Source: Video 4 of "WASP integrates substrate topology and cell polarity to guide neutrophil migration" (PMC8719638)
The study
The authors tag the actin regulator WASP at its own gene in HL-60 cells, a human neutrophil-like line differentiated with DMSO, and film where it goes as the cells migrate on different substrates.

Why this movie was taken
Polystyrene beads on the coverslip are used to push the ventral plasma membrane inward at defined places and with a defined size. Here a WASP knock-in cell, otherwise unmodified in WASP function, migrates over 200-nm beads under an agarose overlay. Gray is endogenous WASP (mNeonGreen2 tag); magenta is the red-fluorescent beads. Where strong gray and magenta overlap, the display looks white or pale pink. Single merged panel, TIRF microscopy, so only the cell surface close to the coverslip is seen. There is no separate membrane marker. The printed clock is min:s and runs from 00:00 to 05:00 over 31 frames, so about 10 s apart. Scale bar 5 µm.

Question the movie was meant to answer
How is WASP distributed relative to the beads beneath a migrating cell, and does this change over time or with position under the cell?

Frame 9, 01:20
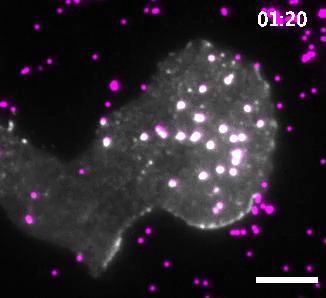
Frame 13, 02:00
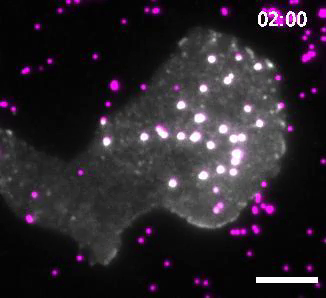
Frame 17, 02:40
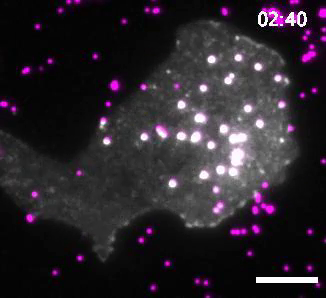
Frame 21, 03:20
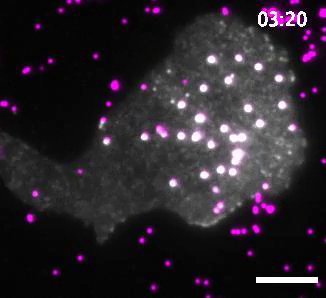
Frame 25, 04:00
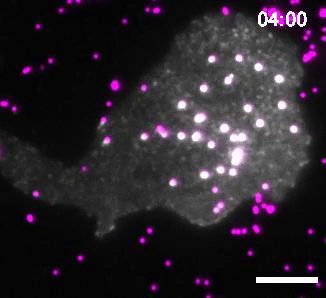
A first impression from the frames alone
WASP loading behaves as if gated by edge passage, then proceeds abruptly or gradually. Seen: beads wait at the rim with little WASP for tens of seconds to about two minutes, then load as the edge moves beyond them. Neighbours covered at about the same time differ: one fills within a 10 s interval (01:40-01:50), the other takes until about 02:10. The upper-edge bead waits from about 03:30, then loads mainly on its cell-facing side at 04:20-04:40. Inference: the trigger may be a threshold of wrapping, followed by cooperative WASP assembly; limited activator supply is the alternative.

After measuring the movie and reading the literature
WASP fills beads after the edge passes
In one crawling neutrophil-like cell, all ten beads fully covered during the film reached half their WASP only after the cell edge had moved at least half a micrometre past them, but whether this is a switch or simply membrane closing round the bead cannot be told.

The tests that would decide the mechanism, a membrane marker on these beads, second-by-second sampling and a Cdc42 reporter, cannot be run here. What can be measured is timing, in one cell.

Sixteen beads or clusters entered the cell during the film, and ten became fully enclosed. They took about 40 to 160 s from first touch to enclosure. In 10 of 10, WASP reached half its final level only once the cell edge was 0.5 to 1.0 um beyond the bead. Timed from touch, half-rise scattered by 4.6 frames; timed from enclosure, by 1.3. The named pair is right: one bead jumped in one frame, its neighbour climbed over about 30 s. The bead by the lower cluster flashed as the rim first touched it, waited about 110 s at a stalled margin with no excess WASP, then filled as a lobe passed.

Several results narrow this. Six of ten beads were half full slightly before the score called them enclosed. Bead-free spots align to passage as tightly as beads, so alignment alone says little; what is special to beads is a lag of about 30 s and a much higher final level. Without the two slowest beads, touch and passage time the rise almost equally well. A halo measure gave the opposite answer when all beads were used, because of one early rim flash.

The mechanism stays open. Filling speed followed edge speed (Spearman 0.83, n=10), so abrupt and gradual may mean fast and slow edges. First-order filling from enclosure fitted six of ten beads best, a steep wrapping dependence three, and first-order filling by wrapping one. In the membrane-marked movie, of three entering beads one waited then jumped, one loaded while open, and one was unclear. An enclosed lower bead still lost WASP, so wrapping is not enough, as the authors' front-signal gate predicts.

The nearest known result is the source paper itself: WASP rises as membrane closes (Fig 3D) and is low at the extreme front (Fig 4C). FBP17 and CIP4 are not required (Fig S3). What remains new is descriptive: beads wait at the rim far longer than the paper's 'within seconds', and fill with the passing edge. I judge membrane closing round the bead the likeliest cause, inferred, and a wrapping switch possible but unsupported.

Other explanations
1. Wrapping threshold plus cooperative assembly (about 10%). For: steep F fits best in 3 of 10 beads (rimA, rimC, pair51); low22's flat wait; V5 upper bead 1.1-1.8x background at 62-75%, then 3.2-4x when encircled. Against: V5 left bead carries a crescent of 2.3-3.0x at 75-81%; edge speed explains filling speed; clipping and 10-s frames hide cooperativity. WASP still reaches beads in FBP17/CIP4 double knockouts (Fig S3), so an FBP17-dependent version is not required.
2. Local front signal (Cdc42) as main gate (about 15%). For: the paper's curvature-AND-front gate; low22 and low15 lie on a slow flank; low64 loses WASP though encircled. Against: neighbouring upper beads fill at different times following local edge passage. No reporter here, so untested.
3. Coverage only: any cell-covered spot brightens. Explains the tight alignment (sham SD 1.21; annulus SD 1.05 v 1.09 without low22) but not final level (sham 87 v about 200-245 at beads) or the 30-s lag.
4. Limited activator supply (<5%): no visible drop at older front beads; weak test because plateaus are clipped.
5. Drift, crosstalk, clipping: 2.3 px tracked; crosstalk 10-17; clipping at plateau only.

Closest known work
Nearest: PMC8719638 (source, opened): same cell; WASP rises as membrane closes (Fig 3D) and from extreme front to front 20-40% (Fig 4C). Left as new: per-bead waits of 40-160 s at the rim, half-rise 0.5-1.0 um behind the edge in 10 of 10 beads, and filling speed following edge speed, all in one cell.
PMC12864879 (opened by passages): cooperative Cdc42/FBP17/N-WASP assembly on curved nanobars, with a threshold idea; N-WASP, fixed curvature, no moving edge.
PMC5559269 (opened by passages): yeast WASP/WIP threshold for actin onset, not wrapping threshold for WASP.
PMC8185649 (opened by passages): WAVE complex, not WASP, at saddle-shaped invagination necks; no bead timing in the passages read.
The literature searches made were too few to claim absence.

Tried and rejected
'Loads only after full encirclement': dropped, since 6 of 10 half-fill slightly earlier. 'Alignment proves bead-specific gating': dropped, since sham sites align as well. Strict proportion to annulus or F: poor fits. Polarised half-coat at upper17: probably a doublet with its inner bead covered. Halo-ring half-times: with all ten beads they reverse the result (2.99 from touch, 5.49 from 10 px beyond) because low22's half-time is caught by the early rim flash (3.1 frames); without it 2.52 v 1.11. Leave-one-out: contact SD exceeds passage SD 2.2-4.0 fold, but dropping both slow beads leaves 1.23 v 1.01. Third V5 bead: 2.2x background at 62%, 1.3-1.6x at 87-93%, 1.8-2.6x when closed, unclear.

